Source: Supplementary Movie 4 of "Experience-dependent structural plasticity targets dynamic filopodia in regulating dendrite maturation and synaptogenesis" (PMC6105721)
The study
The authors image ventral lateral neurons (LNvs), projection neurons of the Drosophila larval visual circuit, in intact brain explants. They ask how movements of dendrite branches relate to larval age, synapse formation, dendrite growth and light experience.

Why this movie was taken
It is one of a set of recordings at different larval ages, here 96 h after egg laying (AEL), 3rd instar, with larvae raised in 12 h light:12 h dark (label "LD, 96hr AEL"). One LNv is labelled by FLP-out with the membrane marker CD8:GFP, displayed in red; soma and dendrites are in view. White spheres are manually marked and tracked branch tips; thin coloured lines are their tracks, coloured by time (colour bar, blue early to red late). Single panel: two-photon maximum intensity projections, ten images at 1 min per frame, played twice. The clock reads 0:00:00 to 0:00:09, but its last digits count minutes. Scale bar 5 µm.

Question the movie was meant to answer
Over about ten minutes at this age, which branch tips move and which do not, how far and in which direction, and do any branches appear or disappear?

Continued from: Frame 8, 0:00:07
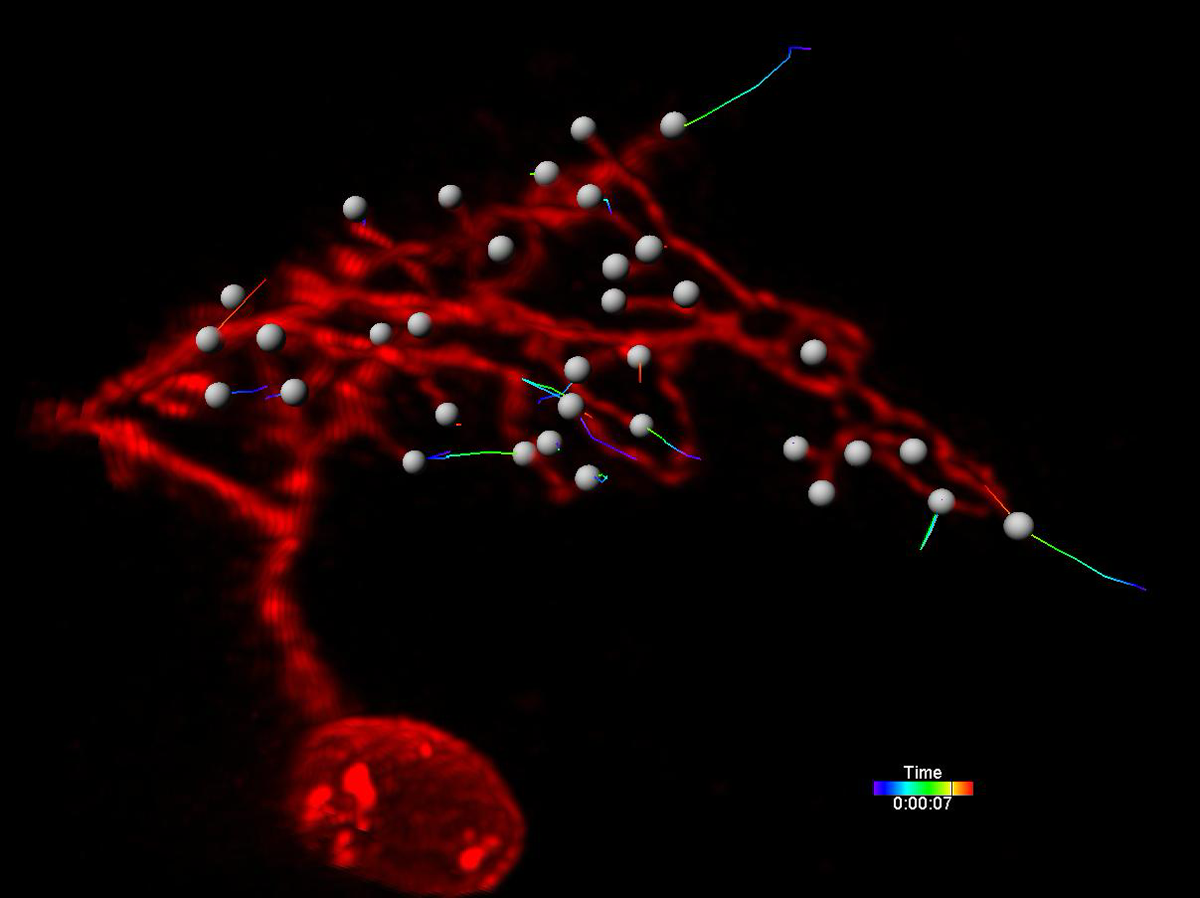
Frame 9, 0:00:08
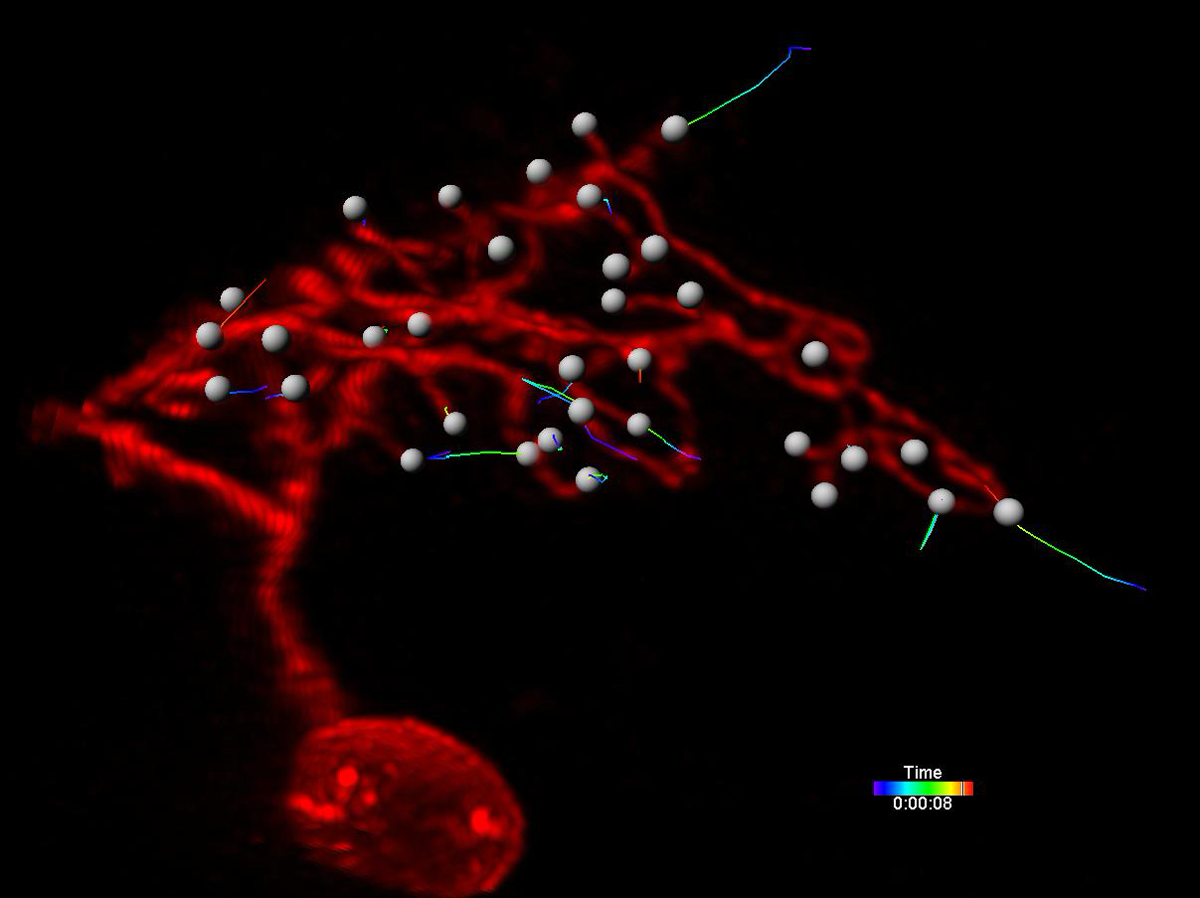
This LNv stays mostly quiet for a second minute, but its two long branches part ways: the upper one stalls (about 0.1 µm), while the other still withdraws about 0.5 µm toward its supporting shaft. The stall may mean that the upper stub has reached a better-anchored stretch, or simply that its disassembly has paused. Because retraction stops in one branch and not the other, local control remains the simpler explanation.

A previously quiet twig below the central shafts moves its tip about 0.3 µm away from its base. Membrane lines up with the tip, suggesting a small extension, but the step barely exceeds jitter. The fast inner twig withdraws about 0.3 µm more along its return path, so last minute's slowdown was probably not a full stop.

Neither the lower twig nor the short twig near the second long branch regrows: both parent processes stay bare. The soma's puncta rearrange again while most tips rest.

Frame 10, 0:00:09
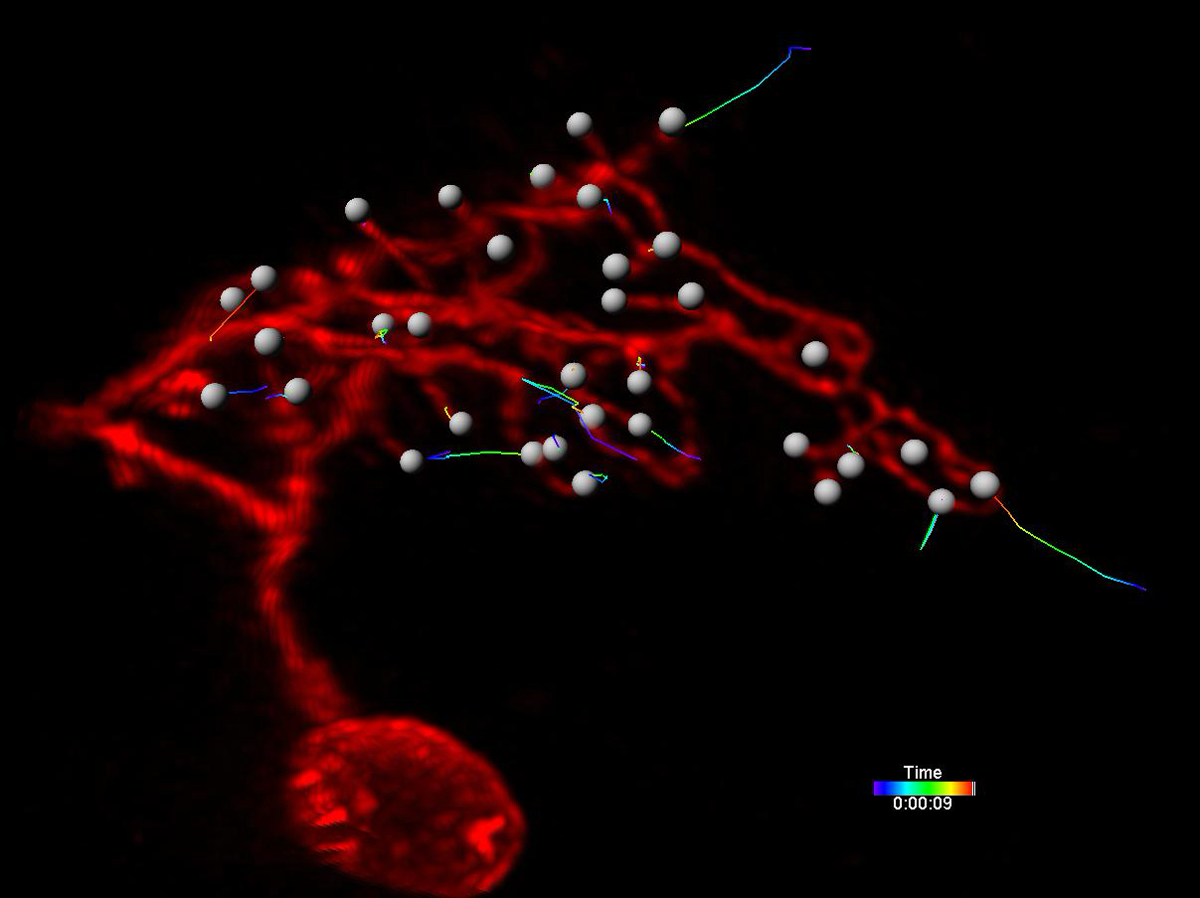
This LNv ends the recording with a late burst at a few terminals on an otherwise settled arbor. Beside the soma-side shafts, a tip that had sat on a shaft moves about 2.1 µm, the largest one-minute step in the movie, while its immediate neighbour holds still. A thin curved process now reaches it across space that was dark in every earlier frame, so this is probably rapid outgrowth of a new branch. Its root overlaps other membrane, and a single frame cannot exclude a process that swung into view.

The second long branch speeds up to about 1 µm of withdrawal and its tip reaches its supporting loop, leaving no clear stub; the upper one stays stalled. A twig below the central shafts moves its tip about 0.6 µm away from its base with membrane behind it, a short extension. The small extension of the last minute holds. The fast inner twig continues slowly back but remains about 1.6 µm beyond where it began.

Over nine minutes, most tips held position while the long branches lost roughly 4–5 µm each. Marks persist even where branches have gone: the membrane shows branches both appearing and withdrawing into their parents.

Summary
This LNv collects input from photoreceptor axons through its dendrite. In developing neurons generally, terminal branches sample partners as actin assembles and disassembles, and synaptic contacts tend to stabilise them. Here, thick shafts and about 25 of 34 marked tips largely held position from 0 to 9 min, suggesting a mostly settled 3rd-instar arbor with local exploration. An inner twig grew nearly 4 µm from 0 to 3 min, then withdrew more slowly to 9 min, while its neighbour withdrew to its shaft by 3 min. One lower twig lengthened briefly in the first minute, reversed at 2 min, and was drawn back to its parent process by 6 min. The two longest outlying branches began shortening slowly, then withdrew in earnest from 3 min. The upper one stalled from about 7–8 min; the other kept withdrawing to its supporting loop at 9 min. A short twig near it emerged at 3 min, extended to 4 min and was gone by 6 min. At 9 min a soma-side tip jumped about 2.1 µm, probably as a new branch. Such mixed behaviour suggests that each tip is probably controlled locally.

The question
The movie answers this well for the isolated branches. Comparing 0:00:00 with 0:00:09, the upper long branch withdrew about 4 µm and the other about 5 µm, both toward the arbor. The lower twig withdrew about 2.4 µm net. The short twig moved about 1.4 µm out and back (0:00:02 to 0:00:06). The inner twig extended about 3.8 µm along its path and ended about 1.6 µm beyond its start. About nine tips ever moved beyond roughly 1 µm; the others mostly jittered. Branches did appear and disappear, although every mark persists, because marks stay on the shaft when a twig is absent. The short twig clearly did both; the soma-side process probably appeared at 0:00:09; the lower twig, the inner twig's neighbour and the second long branch ended at their parents with no clear free length, though a stub hidden by the mark cannot be excluded. Projection hides movement in depth.

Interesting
First, some withdrawal stopped short of the parent: the upper branch paused as a stub. Synapses or adhesions may anchor this point. Confidence is low, because the pause lasts only two or three minutes and other branches withdrew all the way; longer imaging with a postsynaptic marker and labelled photoreceptor terminals would test it.

Second, the short twig emerged and vanished along nearly the same path within about three minutes. It may be a filopodium that found no stable partner. The excursion is fairly certain, but its cause is a guess. An F-actin reporter imaged every few seconds beside labelled axons would show whether it made contact.

Third, the two longest outlying branches retreated together although their rates differed, while an inner twig grew. They may lack input, or explant or imaging stress may favour withdrawal; growth in the same minutes argues against a purely cell-wide collapse. Confidence in the retreat is high, but one neuron cannot show a rule. Many neurons, varied laser dose and labelled axons would separate these possibilities.

